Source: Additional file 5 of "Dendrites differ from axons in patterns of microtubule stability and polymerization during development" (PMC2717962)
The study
The authors culture hippocampal neurons from embryonic day 18 rats and compare microtubule stability (by antibody staining of fixed cells) and microtubule polymerization (by live imaging) in axons and dendrites at different ages in culture.

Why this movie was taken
It is the mid-axon example from an older neuron, 15 days in vitro, one of a set covering dendrites and axons at young and older ages. The neuron expresses EB1-GFP, a tagged protein that binds the plus-ends of microtubules while they polymerize; a moving bright spot (a 'comet') marks a growing end, and its direction gives the direction of growth. Single greyscale panel, widefield fluorescence, one focal plane, no drug treatment. The recording is from the middle region of an axon, with the cell body to the right and the growth cone to the left. The paper does not say what the second, fainter process at lower left is. 20 frames; the frame interval for this movie is not stated (the methods give 600 ms to 1 s exposures), and there is no clock or scale bar.

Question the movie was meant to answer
Are there microtubule polymerization events in the middle of an axon at this age, how many, and in which direction do they travel?

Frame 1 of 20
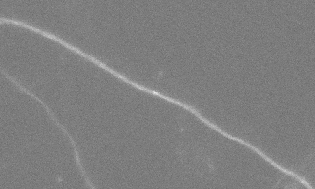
The axon of a hippocampal neuron, 15 days in culture, crosses the field as one thin, unbranched process, carrying a bundle of microtubules that serve as its structural core and as tracks for motor-driven transport between the cell body (right) and growth cone (left). From other work, axonal microtubules are nearly all oriented plus-end outward, whereas dendrites mix both orientations. A plus-end that adds GTP-tubulin gathers EB1 on its newest lattice; EB1 exchanges there within seconds and is lost as the lattice matures, so a comet marks growth itself, and a paused, shrinking or stable microtubule carries none. The movie asks whether ends still grow far from the growth cone in a maturing axon, and whether they head outward.

At this moment EB1-GFP fills the whole shaft, probably mostly as a soluble pool with some weak lattice binding, so the even glow does not report polymerization. One compact spot near mid-segment stands out and is the best candidate for a growing plus-end; fainter unevenness toward the growth cone could be other comets, or just varying axon thickness. A single frame cannot separate a comet from a stationary accumulation; steady travel toward the growth cone would. The fainter neighbouring process, of unknown identity, shows no distinct spot.

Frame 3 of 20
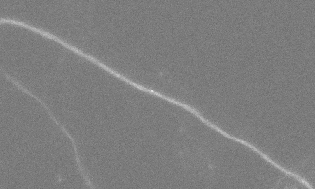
The EB1-GFP spot in mid-shaft now behaves like a growing microtubule plus-end. It shifts a little toward the growth cone in each of two successive frames, about one spot length in total, while nearby specks and the shaft's bends hold their places, so the cell is not simply drifting. This supports the earlier candidate as a comet: tubulin is probably adding at that end while EB1 binds the fresh lattice and leaves the older lattice behind. Its outward heading fits a plus-end-distal microtubule, the orientation expected in axons.

Two small steps are still thin evidence, and an accumulation shifting briefly could look similar. Without a scale or frame interval, the growth rate cannot be given. The unevenness elsewhere along the axon flickers between frames without a clear onward path, so it does not yet count as further growing ends. The fainter process still shows no distinct comet.

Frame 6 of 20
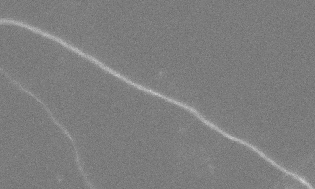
The growing microtubule end slows almost to a pause and loses much of its EB1-GFP. The spot stays within about its own length of where it was, creeping slightly toward the growth cone, while its signal falls to well under half. It remains just detectable in the current frame, on the same edge of the shaft it has followed since it began to move. The axon around it stays as sharp, so a general focus change does not explain the dimming.

A slowing plus-end would look like this. Elsewhere, EB comet size scales with growth rate (PMC13322201), because fewer new GTP-tubulins leave a smaller cap for EB1 while older lattice matures behind it. The end has not clearly stopped: a faint cap persists, so this is better read as slow growth or a brief pause than as a switch to shrinkage. A small accumulation that is being jostled remains possible.

Elsewhere along the axon, brighter patches come and go without a consistent path, so no other growing end can be counted. The fainter process also shows none.

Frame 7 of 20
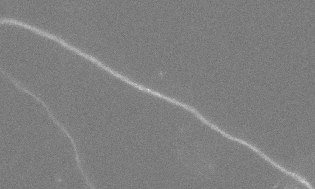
The microtubule end picks up growth again. Its EB1-GFP spot roughly doubles in brightness and steps toward the growth cone by about its own length, along the same edge of the shaft, while the axon's bend and the nearby speck hold their places.

Recovery of signal together with renewed advance fits a plus-end that slowed and then began adding tubulin faster, rebuilding the cap that EB1 binds. The axon was equally sharp through the dim period, so a general loss of focus is a poor explanation for it. The heading remains outward, as expected in an axon.

A fixed camera hot pixel is ruled out, since the spot has advanced repeatedly along the axon while the image did not drift. A small accumulation being carried outward is less likely, because it would not obviously dim when it slows and brighten when it moves, but one such cycle does not exclude it. The rest of the axon and the fainter process show no other travelling spot, so the tally is one outward growth event.

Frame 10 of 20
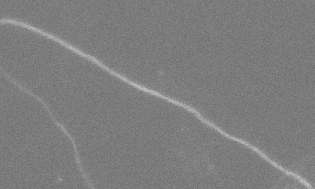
The microtubule end grows on toward the growth cone and then loses its EB1-GFP cap. The spot advances by nearly its own length in each of two frames, flaring to about twice its brightness in the first and falling back in the second. In the current frame only a faint trace is left, at the place it last reached. Since the start the end has advanced about three shaft widths, always outward, along one side of the axon.

The end has probably paused or switched to shrinkage: without new GTP-tubulin the cap is lost as the lattice matures. EB1 loss cannot tell these apart. This end leaving the focal plane is possible, although the surrounding axon stays as sharp. The spot being narrower than the shaft does not argue against a comet, since one microtubule tip is much thinner than the bundle around it. The one-frame flare is not matched by a longer step, so it is unlikely to mean faster growth; a second end briefly alongside, or camera noise on top of the comet, could add to it.

No second travelling spot appears along the axon. A faint brightening on the neighbouring process shows no clear path. The tally stays at one outward event.

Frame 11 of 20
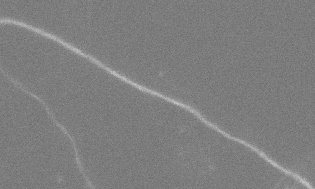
The axon shows no new microtubule growth in this interval, and the end that had been growing does not regain its EB1-GFP signal. The surrounding shaft is as sharp as before and holds its course, so a continuing loss fits an end that has stopped adding tubulin. One frame is too short to exclude a dim cap hidden in the soluble EB1-GFP.

Slightly brighter stretches on the growth-cone side of the shaft are broad and cannot be matched to a travelling spot, so they more likely reflect uneven EB1-GFP, axon thickness or noise. The fainter process shows no distinct comet. The tally remains one outward event.

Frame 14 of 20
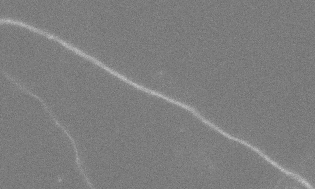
The axon shows no secure new microtubule growth in this interval. On the growth-cone side, a slightly brighter EB1-GFP patch ends as a small spot short of the outer bend. Its apparent steps toward the growth cone are no stronger than the flicker elsewhere along the shaft, so they do not make a path. A plus-end with a weak cap could look like this, but so could a local thickening of the axon or a small accumulation of EB1-GFP, since this stretch of shaft was already a little brighter early in the movie.

The earlier mid-shaft spot does not return, which is what an end that has stopped growing should do, and no other end has taken its place nearby. Most of the bundle is therefore probably not polymerizing at any one moment, or is doing so with caps too weak to see. The fainter process shows no comet. The tally stays at one outward event.

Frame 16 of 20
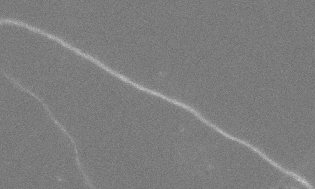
The axon shows no sustained microtubule growth in this interval. On the growth-cone side, the small EB1-GFP spot seen last broadens into the shaft at nearly the same place, and any brightening farther out is no stronger than the flicker along the axon, so neither reports a travelling end.

A compact brightening in mid-shaft, outward of where the first end stopped, sharpens and then softens over two frames without advancing. It is the strongest signal since the first end faded. A plus-end that has just begun to add tubulin, or is growing slowly, could look like this; so could a local accumulation or a thicker stretch. Onward steps would be needed to separate these. Another small spot near the cell-body end of the segment is distinct only in the current frame.

Most microtubules here are probably paused or stable, perhaps held by axonal MAPs such as tau, though this movie cannot show that, and a weak EB1 cap could hide in the shaft's diffuse glow. The fainter process shows no comet. The tally stays at one outward event.

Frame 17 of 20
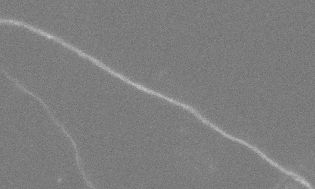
The axon shows no new microtubule growth that can be followed in this interval. On its growth-cone side a compact EB1-GFP spot appears short of the outer bend, almost exactly where a small spot stood three frames ago. Return of signal to one place fits a local accumulation or a slightly thicker stretch of axon better than an end that has been growing, because a growing end should have moved on by then. A plus-end starting to grow from this site is possible, and onward steps would show it.

The compact mid-shaft brightening fades, so if it was a growing end its cap has shrunk or been lost; other stretches brighten nearby without a traceable path, which looks like flicker rather than polymerization. The fainter process is unchanged and shows no comet. The tally stays at one outward event.

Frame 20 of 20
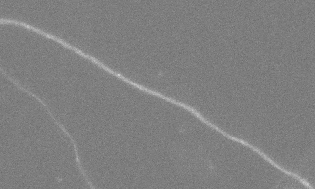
The axon ends the movie with two local EB1-GFP spots but no growing microtubule end that can be followed. On the growth-cone side, the spot fades where it was and another appears much farther out, at the outer bend, where it barely moves through the last two frames. One end is unlikely to link them: it would have to advance several times faster per frame than the end seen early in the movie. Two separate sites with varying signal, or a new end just starting at the bend, fit better.

In mid-shaft, a compact spot sharpens over the last two frames and shifts outward by less than its own length. It lies slightly outward of the mid-shaft brightening seen a few frames earlier, so both could be one plus-end that grew slowly, lost its cap and resumed. The signal is missing in between, however, and the movie ends before further steps can test this.

The fainter process shows no travelling spot. The final tally is one outward growth event, one unconfirmed outward candidate in mid-shaft, and no inward growth. Polymerization here thus looks sparse, though dim caps could hide in the soluble EB1-GFP.

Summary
The axon is held up by a bundle of microtubules that also serve as transport tracks; plus-ends adding tubulin collect EB1, which leaves when growth stops. Throughout frames 1-20 the axon keeps its course and focus, with an almost even EB1-GFP glow that falls by about a sixth, probably by bleaching. Against it, one microtubule end in mid-shaft grows outward. Its EB1-GFP comet advances toward the growth cone from frame 1, nearly stalls and dims in frames 3-6, brightens and advances again in frames 7-9, and is lost by frame 10, most likely because growth paused or turned to shrinkage. It never moves back, follows one side of the shaft, and covers about three shaft widths. Later signals are local: spots on the growth-cone side (frames 14-20) form no path, and a mid-shaft spot (frames 15-16 and 19-20) may be a slow outward end but is lost in between. Most microtubule ends here were thus not growing visibly. With no stated frame interval or scale, neither duration nor growth rate can be given.

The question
Yes, there is polymerization in the middle of this axon: one clear event, heading outward toward the growth cone, in frames 1-9. One further outward candidate, in mid-shaft (frames 15-20), is unconfirmed, so the defensible count is one, possibly two. No growth toward the cell body was found, and no comet in the fainter process. A second comet about as bright as the first would have been seen travelling either way along the axon; one half as bright could be missed, and one a quarter as bright would be. Growth is therefore sparse among visible ends, and its direction fits the nearly uniform plus-end-outward axons known from other work, where under about 5% of growing ends point to the cell body (PMC4947180). Twenty frames of one axon, with one clear event, give neither a reliable frequency nor proof of uniform polarity.

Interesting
1. The shaft glows evenly while comets are scarce (all frames). EB1-GFP could be mostly soluble or bound weakly along older lattice; in fly neurons, tau keeps EB1 off the lattice (PMC8284659). The glow is certain, its cause is not. FRAP, a soluble fluorescent filler and an EB1 mutant that cannot bind microtubules would separate these.

2. The growing end dims as it stalls and brightens as it resumes (frames 3-7). A cap that shrinks and regrows with growth rate would do this, as EB comets do elsewhere (PMC13322201). Confidence is moderate, from one cycle; the extra flare in frame 8 comes without a longer step, so brightness does not track speed throughout. Faster imaging with labelled tubulin would test whether the end really pauses.

3. Brightness recurs near one place on the growth-cone side (frames 14-20) and appears at the outer bend (frames 19-20). These could be varicosities or presynaptic sites where microtubules pause or start; elsewhere, presynapses are described as rich in dynamic plus-ends and as sites of new microtubule formation (PMC12619239). Confidence is low, since flicker may suffice. Longer recordings followed by synapsin staining, with a volume marker, would show whether the sites persist and coincide with boutons.

